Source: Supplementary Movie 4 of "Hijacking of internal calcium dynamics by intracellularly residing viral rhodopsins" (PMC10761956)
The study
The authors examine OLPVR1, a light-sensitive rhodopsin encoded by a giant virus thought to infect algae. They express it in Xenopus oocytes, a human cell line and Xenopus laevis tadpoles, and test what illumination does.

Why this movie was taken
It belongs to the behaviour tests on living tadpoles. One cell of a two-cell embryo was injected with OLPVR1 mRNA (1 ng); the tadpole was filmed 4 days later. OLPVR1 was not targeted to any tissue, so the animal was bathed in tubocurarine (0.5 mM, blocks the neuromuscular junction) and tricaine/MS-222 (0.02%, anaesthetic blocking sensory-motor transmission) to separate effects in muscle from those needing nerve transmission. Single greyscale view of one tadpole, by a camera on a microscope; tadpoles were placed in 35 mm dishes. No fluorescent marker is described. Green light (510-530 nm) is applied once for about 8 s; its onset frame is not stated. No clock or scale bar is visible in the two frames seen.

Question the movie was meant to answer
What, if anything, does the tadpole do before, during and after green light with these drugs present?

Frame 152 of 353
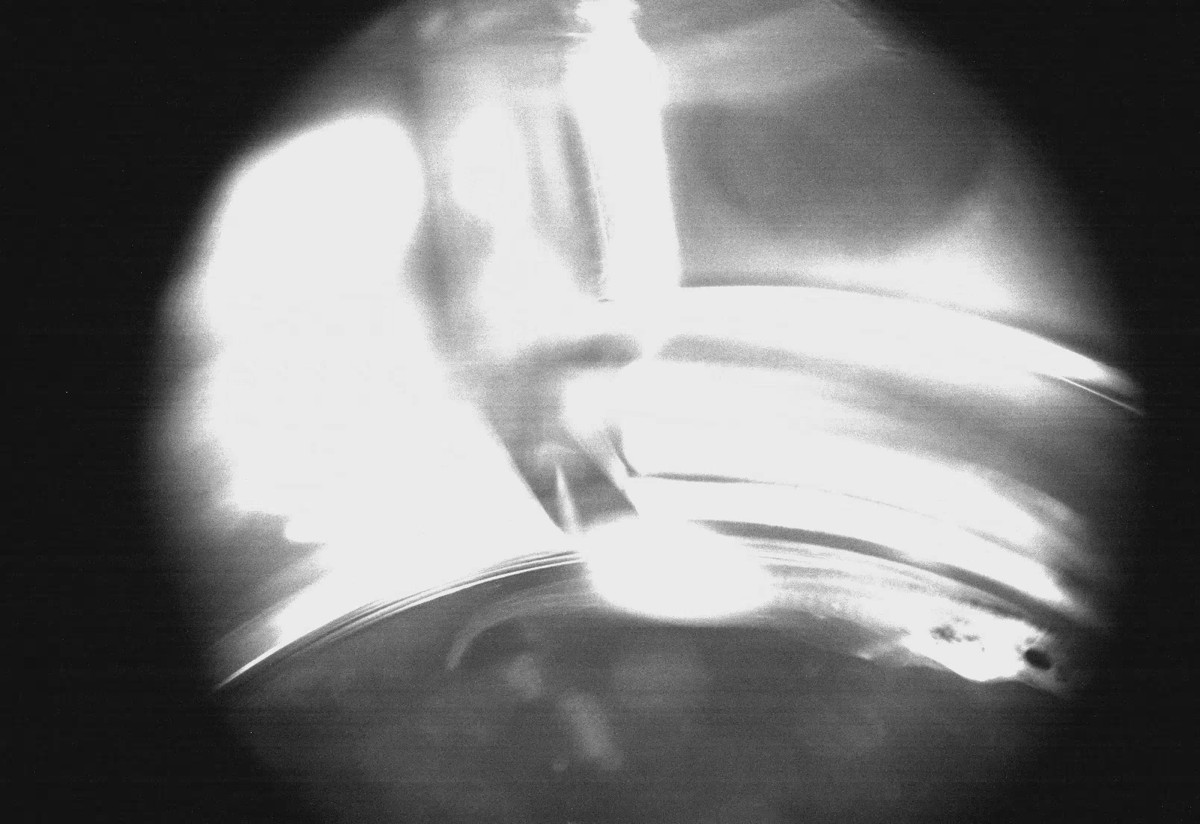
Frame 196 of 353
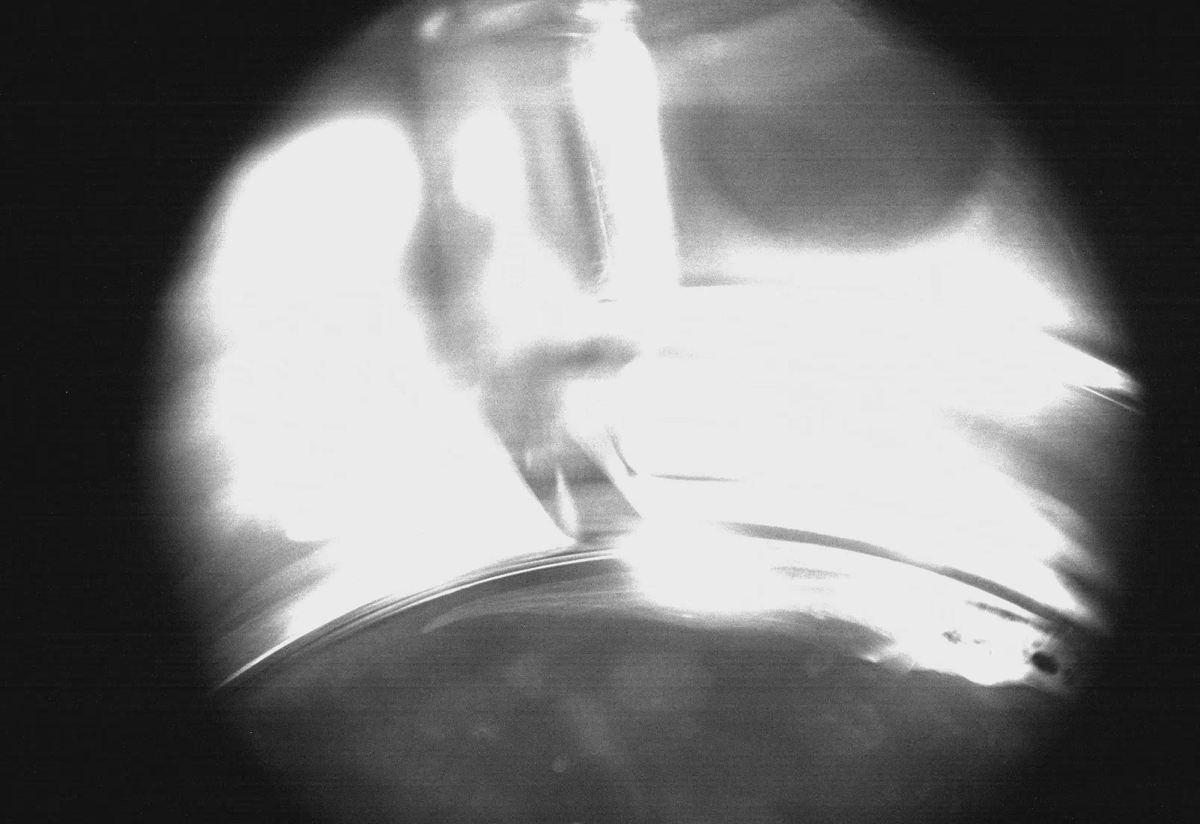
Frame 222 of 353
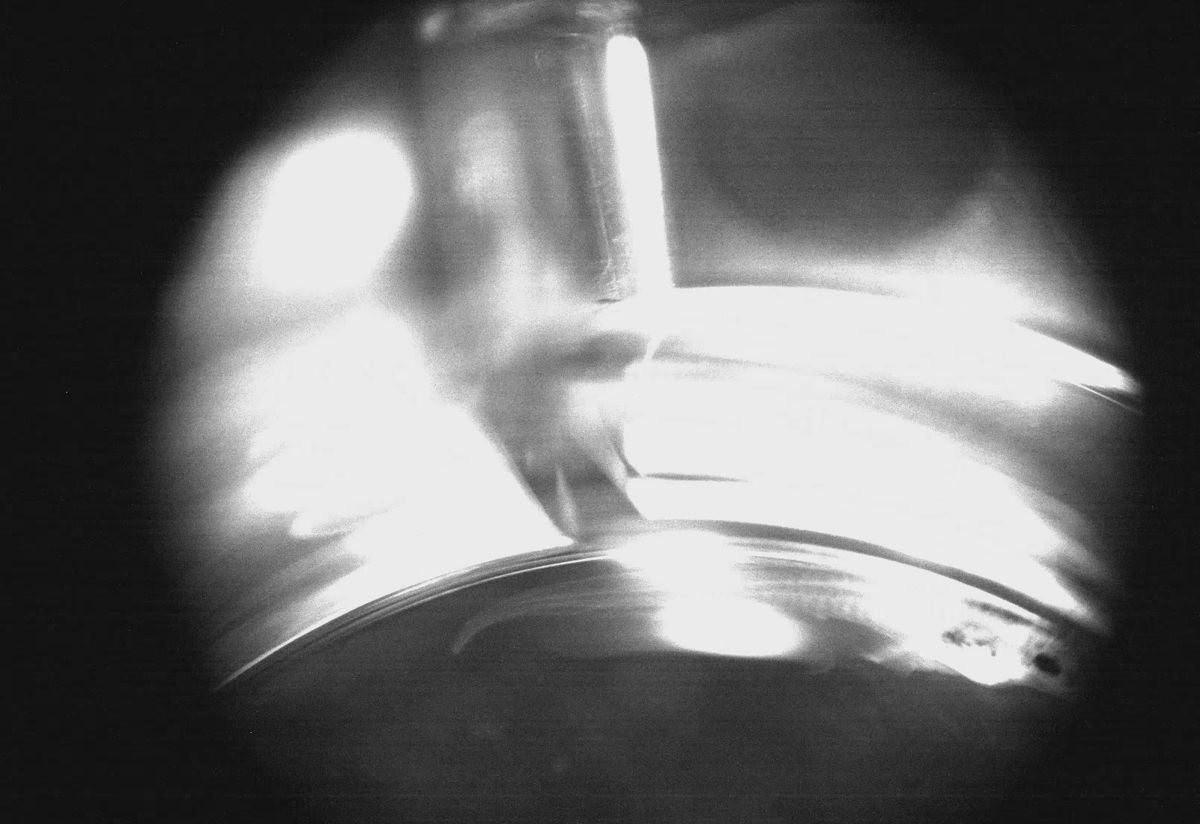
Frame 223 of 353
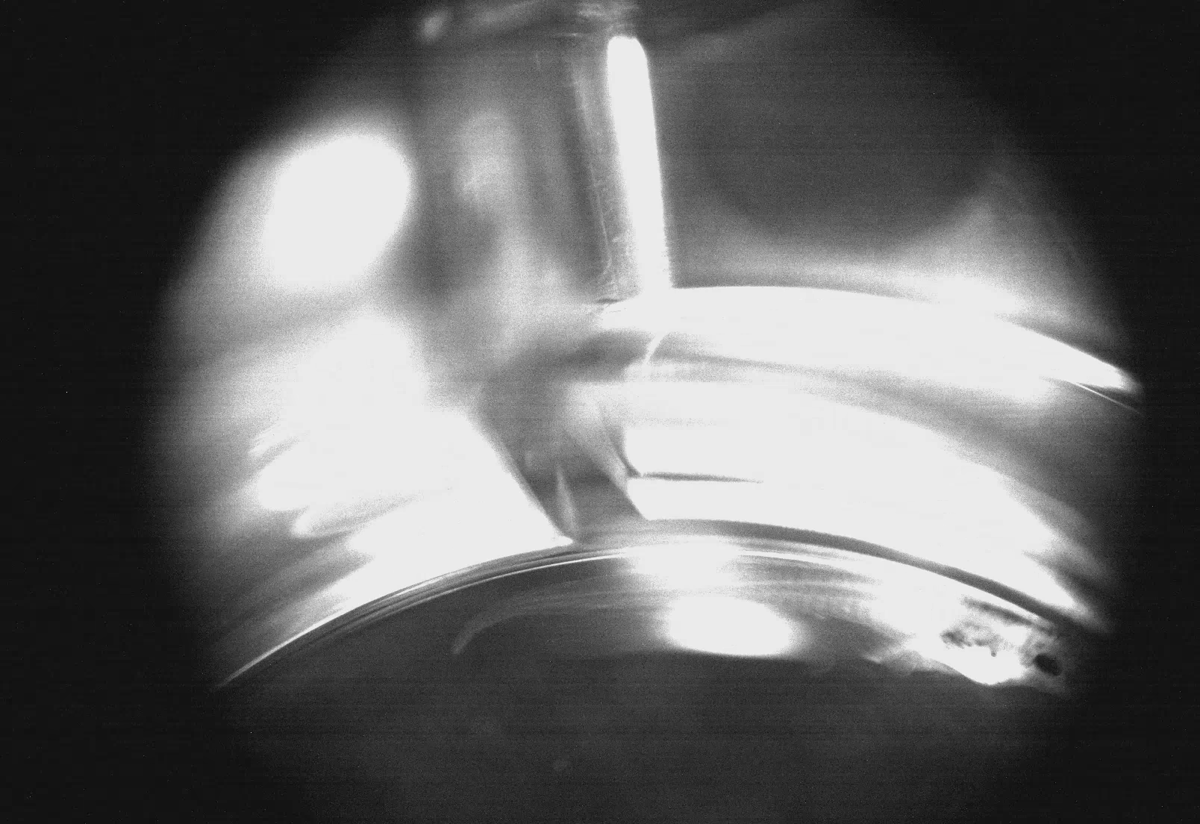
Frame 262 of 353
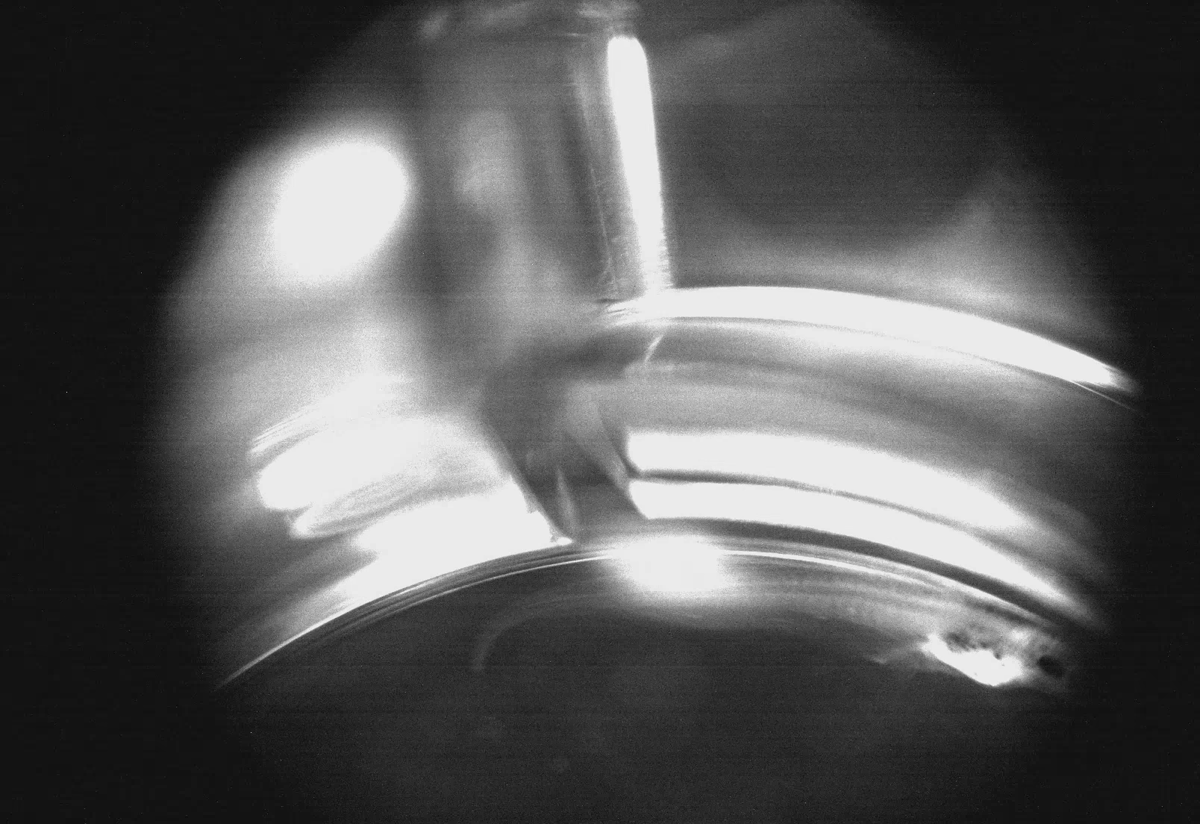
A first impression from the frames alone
The tail bends under the light despite the nerve and neuromuscular block, and releases once the light is gone. Seen: the tail is still before the added light. A one-sided hook forms from frame 114 to about 120. The final hook opens mainly from 289 to 304, as the last light leaves. No alternating strokes appear. Known: tubocurarine blocks the muscle acetylcholine receptor and tricaine suppresses nerve sodium channels. Inference: the trigger lies within muscle, probably OLPVR1 raising calcium around the myofibrils. The movie contains no drug-block test, uninjected animal or calcium readout. This is the behaviour the experiment was designed to test, so it is important but not unexpected.

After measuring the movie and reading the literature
Paralysed tadpole's tail curls under green light
In one drug-paralysed tadpole carrying a viral light sensor, the tail curled to one side under green light, partly let go, curled again and straightened as the light left; the source paper already reports this curling and attributes it to muscle.

A tadpole bathed in a neuromuscular blocker and an anaesthetic should not move its tail. In this movie, 1 of 1 such animal did when green light arrived. Brightness starts rising at about frame 96 and peaks at 110-114. The tail tip has moved about 3 px at frame 112, 13 px at 115 and 56 px at 120, towards the dish interior. The background does not move, and the distance from eye to tail tip shortens from about 624 to 583 px by frame 148. The tail really changes shape.

The bend is not one hold. Between frames 154 and 172, with the lamp on, most of it opens; between 198 and 264 it forms again, more strongly; it opens finally from about 280 to 304, after the main light has fallen. Corrected for drift, the tail ends as straight as it began. The first reader's frames are right, with two corrections: two bends, and an animal that was gliding forward, not still.

What cannot be tested here comes first: no other movie uses the drugs, there is no drugged LacZ animal, and muscle calcium was not recorded. The other movies help only loosely. An undrugged OLPVR1 tadpole curls to one side around green light but also changes after light-off; the one LacZ tadpole's tail holds still.

The paper reports this result itself. Four of five drugged, light-responsive tadpoles from one batch still responded, by tail flicking, and the authors conclude that flicking directly reflects calcium release in muscle. Figure 5c appears to show this very animal. The review file states that each drug at this dose abolished the response to a water jet in uninjected tadpoles. Muscle as the site is therefore well supported; the calcium step in the tadpole is inferred. ChR2 mouse muscle also contracts to light despite curare, but TTX markedly reduced that response, so an electrical route is less likely, not excluded, under tricaine.

Two measurements do not fit a simple light-on, muscle-on account: the tail opened in mid-light, and it bent again while brightness near it fell. Fading response or lamp movement may explain this; neither is tested.

One side observation was not found in the paper: glide speed at least roughly halves during the episode and recovers from frame 295. Its timing follows the tail more closely than the lamp, so drag is the likelier cause; n = 1.

Verdict: the bend is confirmed, and it is already the paper's own result.

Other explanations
(1) OLPVR1 depolarises the muscle membrane and triggers contraction electrically: about 10%. For: direct muscle depolarisation by ChR2 contracts mouse muscle despite curare. Against: tricaine should oppose it, as TTX markedly reduced that ChR2 response, and the paper finds store calcium release in oocytes and HEK cells. (2) Residual nerve drive through an incomplete block: about 5%. Against: slow one-sided bend, no strokes, and dose tests; but the dose tests were on other, uninjected animals, and this movie contains no touch test. (3) Heat or an ordinary light response: about 3%. Against: 0 of 31 lacZ and movie 5 still; all as far as I could see without drugs. (4) Dish bump, passive drift or glare: <2%. Background fixed, eye-to-tip distance changes, hook visible outside the glare.

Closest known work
Nearest: PMC10761956 (source, opened): same result and interpretation, apparently the same animal in Fig. 5c. Left as new: only the partial release and re-bending within one illumination, n = 1. PMC4633712 (opened at passages): light contracts ChR2 mouse muscle despite curare; differs in species and membrane-depolarising mechanism, and TTX markedly reduced it. PMC4077833 (opened at passages): MS-222 in Xenopus tadpoles, no optogenetics. PMC13582892 (opened at passages): cites the source result. PMC4475236 (abstract plus a word search with no match): ChR2 control of mouse muscle. PMC7659345 (abstract only): viral rhodopsins 1; VirChR1 reported impermeable to calcium.

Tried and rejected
First eye detector pinned at its window edge, second crashed; replaced by template tracking, whose match score falls to 0.85 by frame 353. Curve fit not used for numbers: corrupted by reflections at 265-285 and tied to the hand readings. The 47 px tip offset at the end looked like incomplete release but is forward glide. Image brightness was rejected as a light-dose measure because reflections saturate and move, so why the tail opened in mid-light could not be tested.

